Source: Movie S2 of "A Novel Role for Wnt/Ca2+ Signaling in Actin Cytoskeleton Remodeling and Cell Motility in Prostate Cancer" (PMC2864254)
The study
The authors measure Wnt5A in human prostate tissue and cell lines, and test what Wnt signalling and the calcium-dependent kinase CaMKII do to the actin cytoskeleton and motility of cultured prostate cells, using scratch wounds, confocal and electron microscopy, and live imaging.

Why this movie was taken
It is the untreated control of the live scratch-wound assay, for comparison with cells given AIP (a CaMKII inhibitor) or recombinant Wnt5A. The caption says only "prostate cancer cell line"; the figure it refers to used PC3, a human prostate carcinoma line. A confluent layer was scratched with a WoundMaker tool and imaged in an Incucyte. Single greyscale panel; no fluorescent marker is described for this assay. The paper gives 1 h intervals, and the printed clock runs from day 0, 0:00 to day 1, 2:58 (about 27 h), although the methods mention 12 h of imaging. No scale is given.

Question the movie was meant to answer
How do the cells at and around a scratch wound behave over time without treatment, and does the width of the gap change, and how fast?

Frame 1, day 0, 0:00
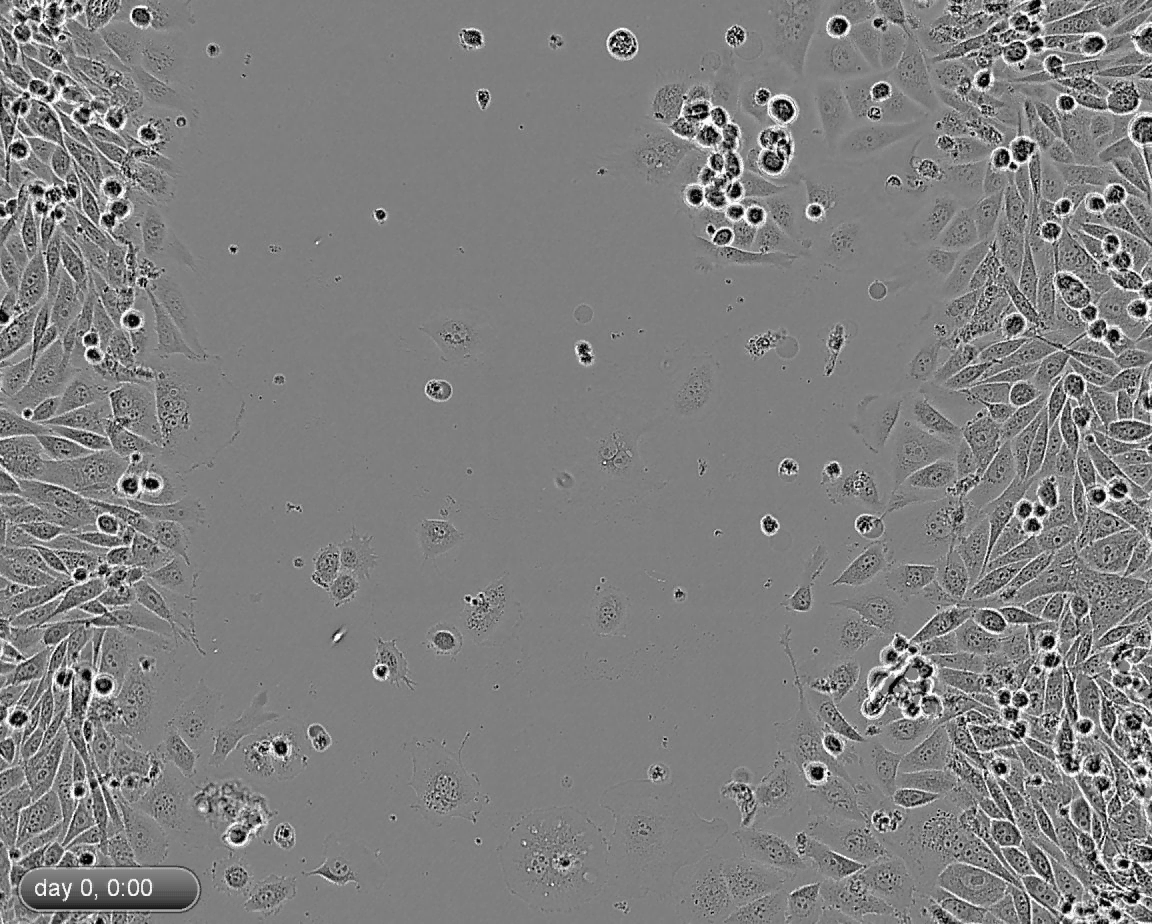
This is a sheet of human prostate carcinoma cells, probably PC3, whose neighbours have been scraped away, giving the cells at the margin free space to enter. Crawling cells generally push out a lamellipodium by actin polymerisation, grip the substrate through integrin adhesions, and pull up the rear with myosin II. Wnt5A can raise intracellular calcium and activate CaMKII, which may tune this actin machinery. This untreated culture gives the baseline for that test, although spreading and division can also help fill a gap.

The wound is open, averaging a little under half the width of the field and varying between about 40% and 60% along its length. Behind both margins, spindle-shaped and polygonal cells are tightly packed, while many at the front are broader and so thin that they give little phase contrast. A few on the right already extend long processes into the gap. Such spreading suggests that the cells had some time to respond between scratching and clock zero, or were only partly dislodged.

The scratch was incomplete: scattered attached cells, some very widely spread, remain inside and could contribute to closure independently of the margins. The bright round cells, single or clumped, are probably a mix of detached, dying and mitotic cells, which one frame cannot separate. Migration and its speed cannot be judged yet.

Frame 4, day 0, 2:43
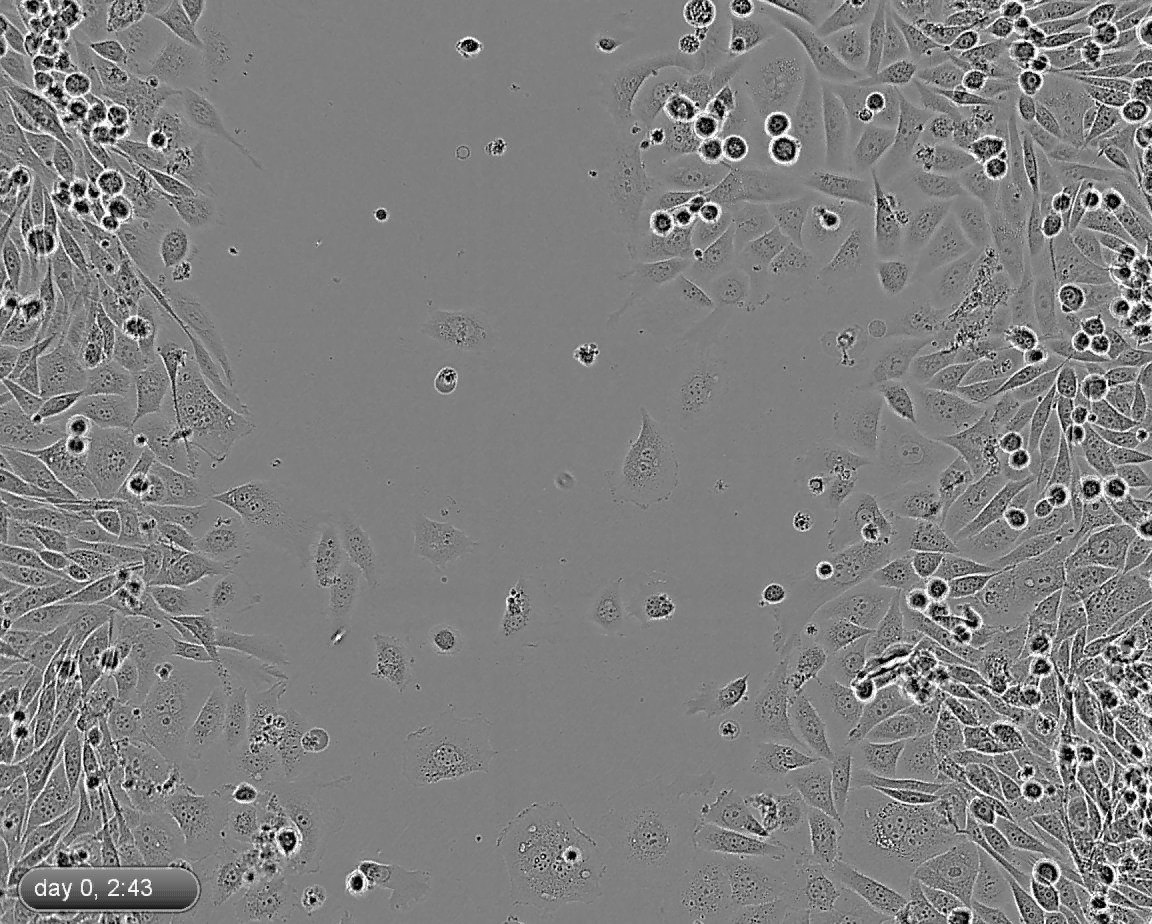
Both margins have begun to advance, so the untreated cells are entering the free space, but slowly: after 2.7 h the gap has lost about a sixth of its width, and almost none of that bare ground went in the first 43 minutes. The front moves as broad, thin cells that mostly stay in contact with those behind, while the dense rear loosens. This fits lamellipodial crawling plus spreading, with rear crowding perhaps helping.

Stranded cells contribute early. Beneath the upper rounded clump, cells flatten and join the right-hand sheet, and some of the rounded cells disperse or spread. Deep in the gap, isolated cells change shape more than they travel; one polarises, with a broad front and narrow tail, along the wound rather than across it. Free space alone therefore does not set direction.

Protrusion is reversible: the long process on the right is withdrawn by 1:43, so it did not herald lasting advance. Division probably runs from the start. Behind the right margin, two attached cells rounded up by 0:43, and by 2:43 two close pairs of smaller round cells lie near their places. Behind the left front, a sphere present at 1:43 is likewise a touching pair an hour later.

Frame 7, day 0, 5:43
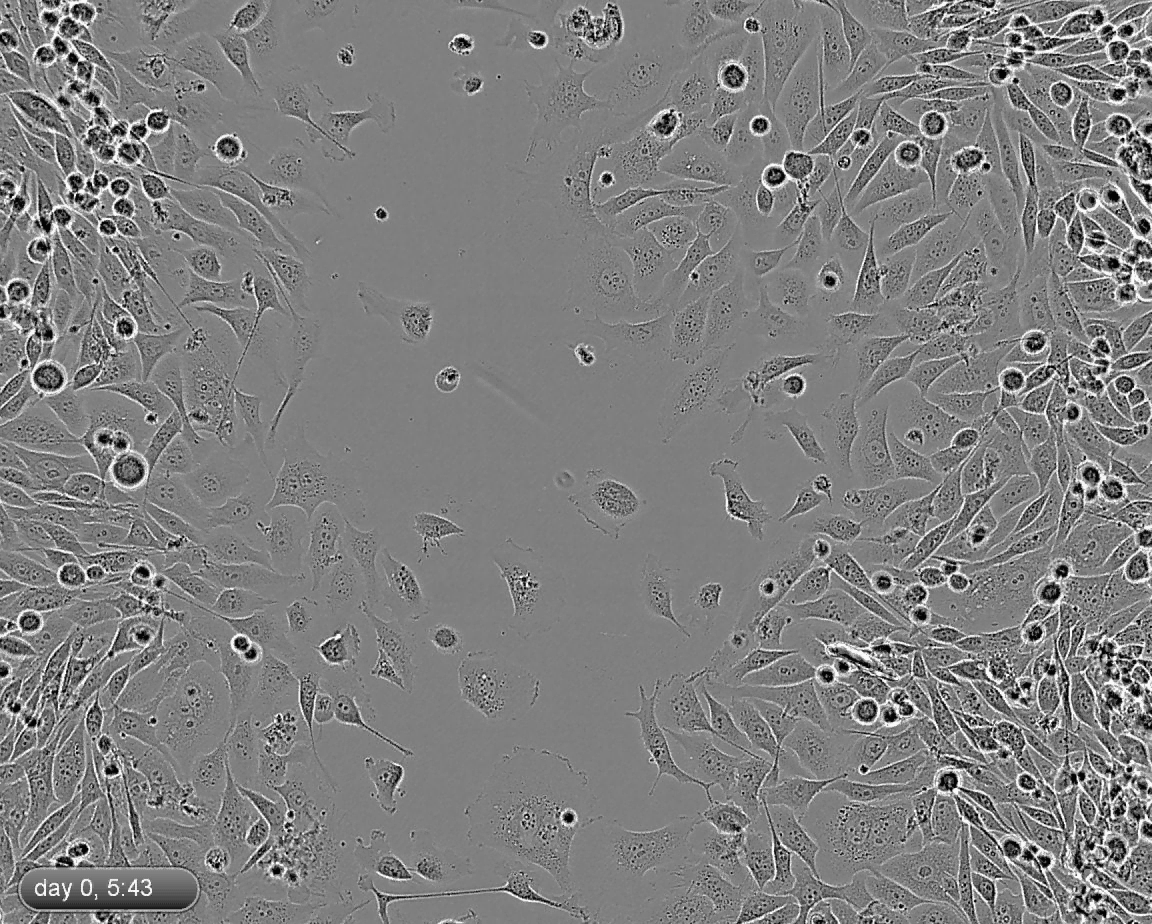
Closure has picked up: the cells have taken up about half of the remaining gap width in these three hours, and about two-fifths of its bare ground. Both margins advance, but part of the gain comes from absorbing stranded cells. The left sheet reaches the small group lying just ahead of it, and the island under the upper right clump is now a continuous flat patch of the right-hand front.

The fronts have also become ragged. Leaders on the left extend long processes, and at the right margin single elongated cells crawl ahead with open space around them, weakening the earlier picture of mostly cohesive advance. PC3 cells lack α-catenin and, on flat substrates, pass one another without stable contacts (PMC3554680), so if these are PC3, weak cadherin–actin coupling could explain this.

The tailed cell in the gap drops its tail, broadens and repolarises, so its lamellipodial activity persists but its direction does not. In the lower gap, a touching round pair seen at 3:43 flattens into two spread cells by 5:43; they may be daughters respreading or loose cells settling.

On the left, two cells newly round up large, probably for mitosis. The touching pair beside them has stayed rounded since it replaced a sphere, so those cells are slow to respread or are failing.

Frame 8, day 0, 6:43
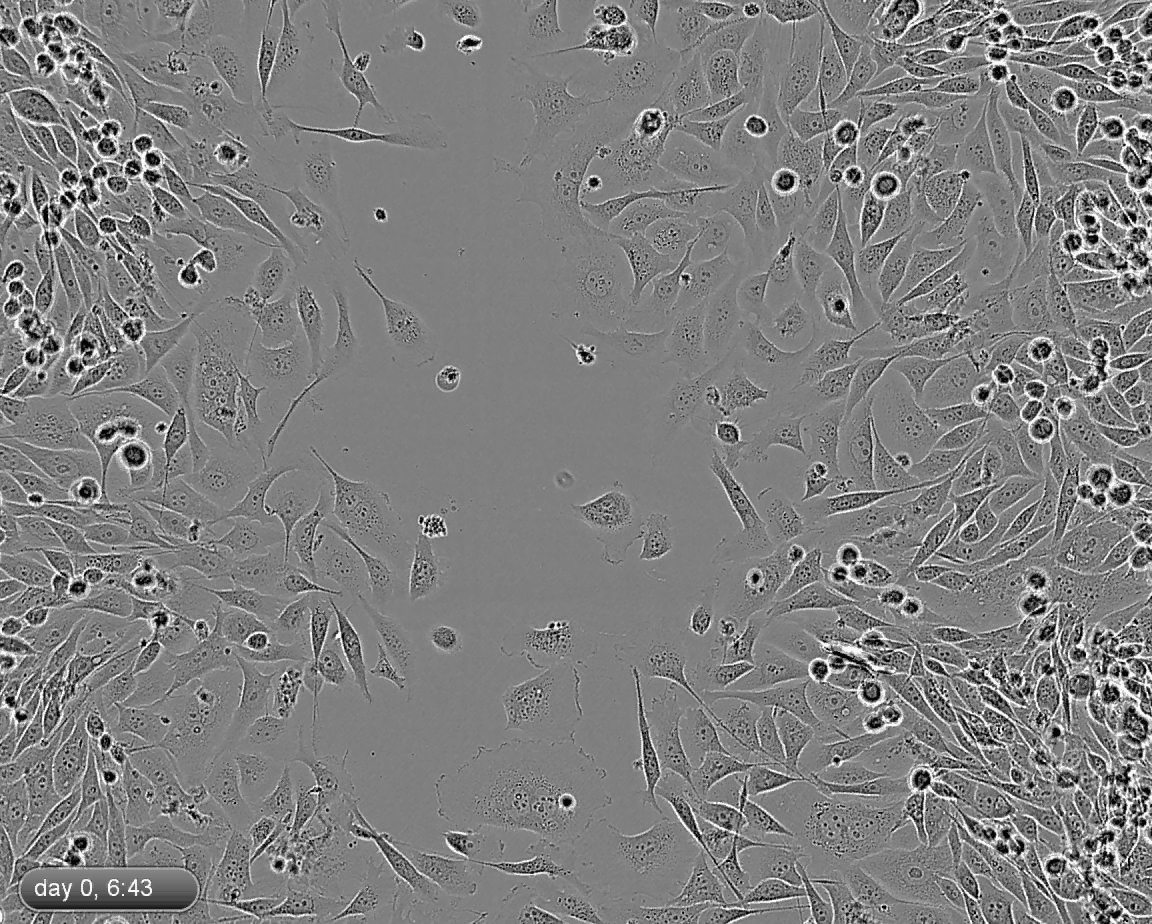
Closure continues, but unevenly: in this hour the sheets gain modest ground, mostly where thin protrusions spread ahead of the upper right front and a left-hand leader stretches across the wound axis behind a broad leading edge. Much of the motility is not directed inward. At the right front, two cells become narrow spindles lying mainly along the wound, and a small gap cell appears to drop its tail and crawl along it until it meets a neighbour. Actin protrusion is therefore active, but polarity is still weakly aligned with the free space.

The lower gap is becoming bridged. A long, stretched cell shortens, probably by releasing its trailing attachment and contracting through myosin, while the giant cell widens its lamella and stranded cells link the two fronts. Local closure here depends heavily on leftover cells.

One spiky gap cell seems to have rounded into a blebbed cluster, suggesting detachment or death. A large rounded cell on the left remains undivided beside the older rounded pair.

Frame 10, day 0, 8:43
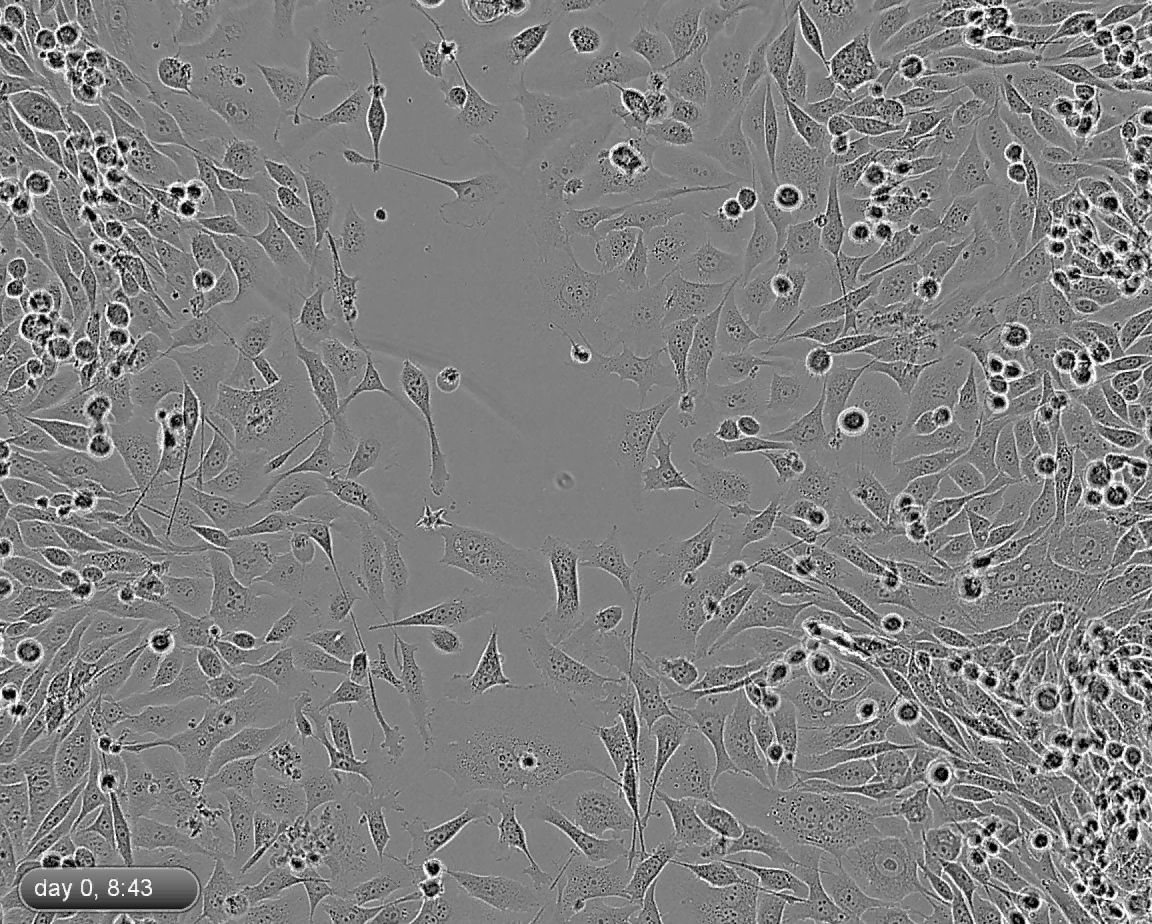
The cells are now closing the wound by bridging more than by an even advance. The lower part loses more than half of its bare ground in two hours: a broad cell from the left front moves in to meet the stranded cells, while the giant cell's lamella nears its neighbours. Bare substrate remains between them, so this is contact without a sealed sheet. Higher up, the right margin barely moves, and leaders from the left take up only about a fifth of the bare ground.

The upper left leader has turned traction into travel. Its body moves toward the right sheet behind a broad lamella, while a long tail stays anchored, probably because rear adhesions release slowly. The lower tailed cell instead extends a long process along the wound, and spindles at the lower right keep that axis. In the old gap as a whole, about half of the oriented cell outlines lie along the wound and only a fifth across it, so polarity is still poorly aligned with the gap.

Mitosis gains further support: large rounded cells on the left and behind the right front, and another near the lower bridge, are each replaced by closely paired smaller cells. Hourly sampling misses cleavage itself, but division probably adds cells during closure.

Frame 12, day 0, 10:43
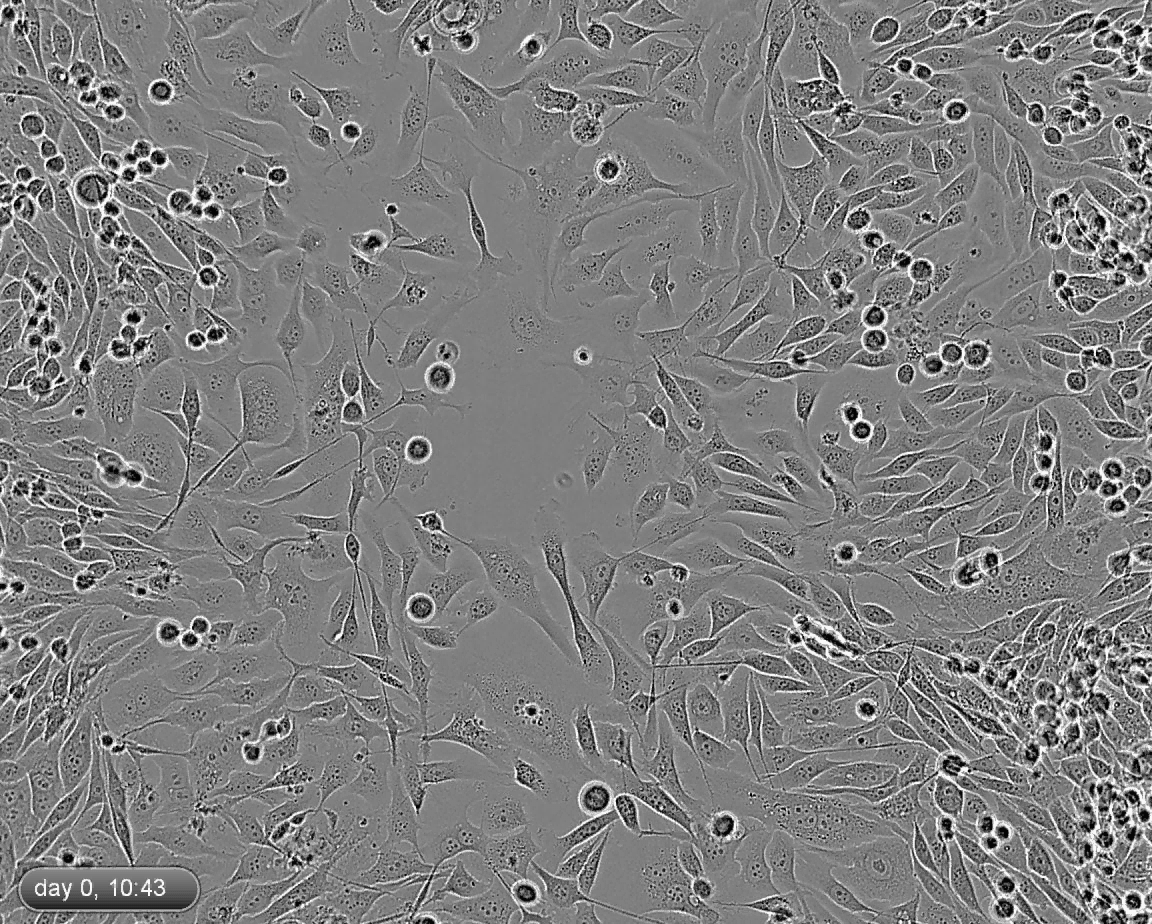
The gap is now narrowing fastest in its upper part, where closure had lagged: about two-thirds of the bare ground there goes in two hours, against less than half in the centre. Cells from the left nearly meet thin, spread cells of the right front, and cells at the top form a loose bridge. Bare substrate persists in a central pocket, where advance is slower, and between the stretched cells below.

The upper left leader seems to free its tail by 9:43, as expected once rear adhesions release. A spindle near its last position then lies along the wound; if it is the same cell, polarity was again lost after a productive step. Behind the right margin, more followers become elongated and point obliquely toward the gap, perhaps because space ahead relieves crowding and lets them align.

Two large rounded cells appear at the left front, one where the tailed cell had been. They are probably entering mitosis, which would pause their crawling. Just behind them, a rounded cell at 9:43 is two stacked, touching cells at 10:43, and behind the right margin another becomes a touching pair; both are consistent with division.

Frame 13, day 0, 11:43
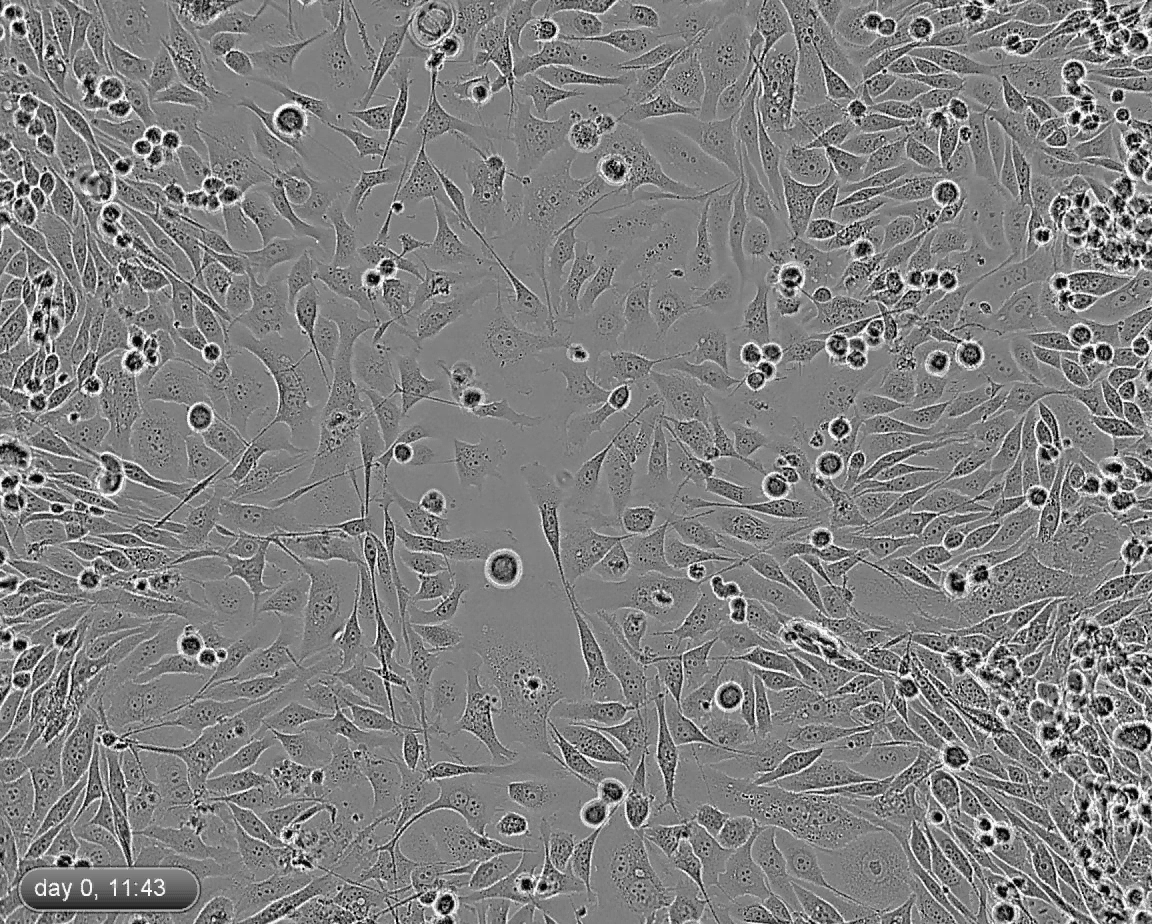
The cells keep closing the central pocket, but mitosis-like rounding now reopens part of the bridge below it. The broad cell that had moved in from the left front is gone, and a large sphere lies where it was. It probably rounded up to divide, dismantling its adhesions and withdrawing its lamella. Contact made by one cell was therefore not secure closure.

The left-front cells that had rounded earlier give way to smaller rounded and spread cells, and an isolated flat cell now sits ahead of them in the pocket. It may be a daughter that has respread. At the lower right front, a large rounded cell is replaced by two tightly apposed, still rounded smaller cells, clear support for division.

Above, the leader-like spindle extends obliquely, its tip reaching the right sheet's thin cells and strengthening the upper bridge. The lower spindle instead crawls along the wound into the pocket, so traction remains active while its direction is poorly matched to closure.

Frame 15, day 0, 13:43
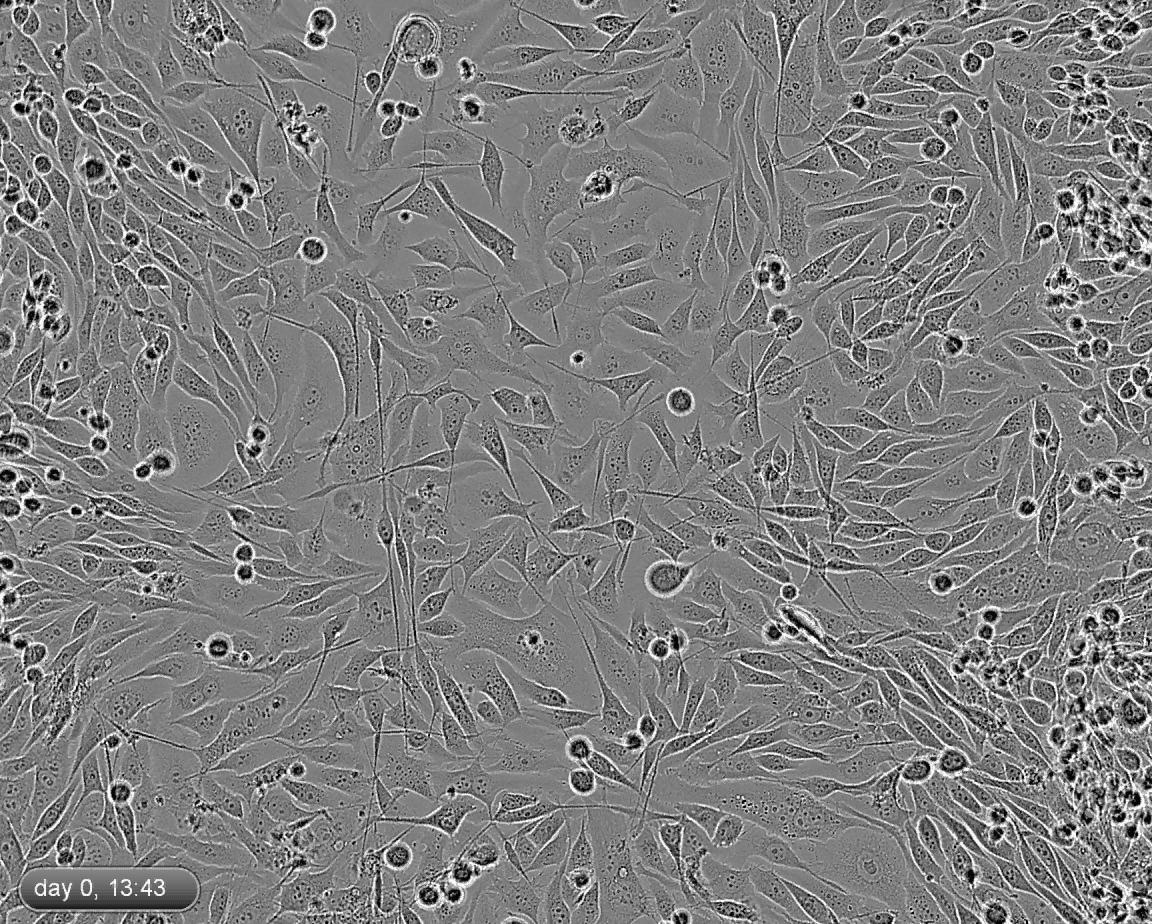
The cells have now joined across the central pocket. By 12:43 bare ground is down to a percent or two of the field, in scattered scraps, and an hour later almost none is left, so after about 12.7 h the wound no longer has two distinct margins. Polygonal and spindle-shaped cells from both sides interleave there, leaving only small spaces. The result is a loose network rather than a sealed sheet, as expected if cell–cell adhesion is weak.

The gap left by mitotic rounding was brief. By 12:43 the large sphere has become two small, touching round cells, strong evidence that it divided. An hour later flattened cells occupy that spot, probably including the daughters, which rebuilt adhesions and lamellipodia. Division thus interrupts a bridge, then adds cells to it, though crawling neighbours also help. Behind the right front, another large sphere gives way to a small rounded cluster and then flat cells.

Not all rounding ends this way: a sphere at the upper left persists to 12:43, then a granular, blebbed cluster lies near its place, suggesting death. New large spheres amid the joined cells show that rounding continues after contact.

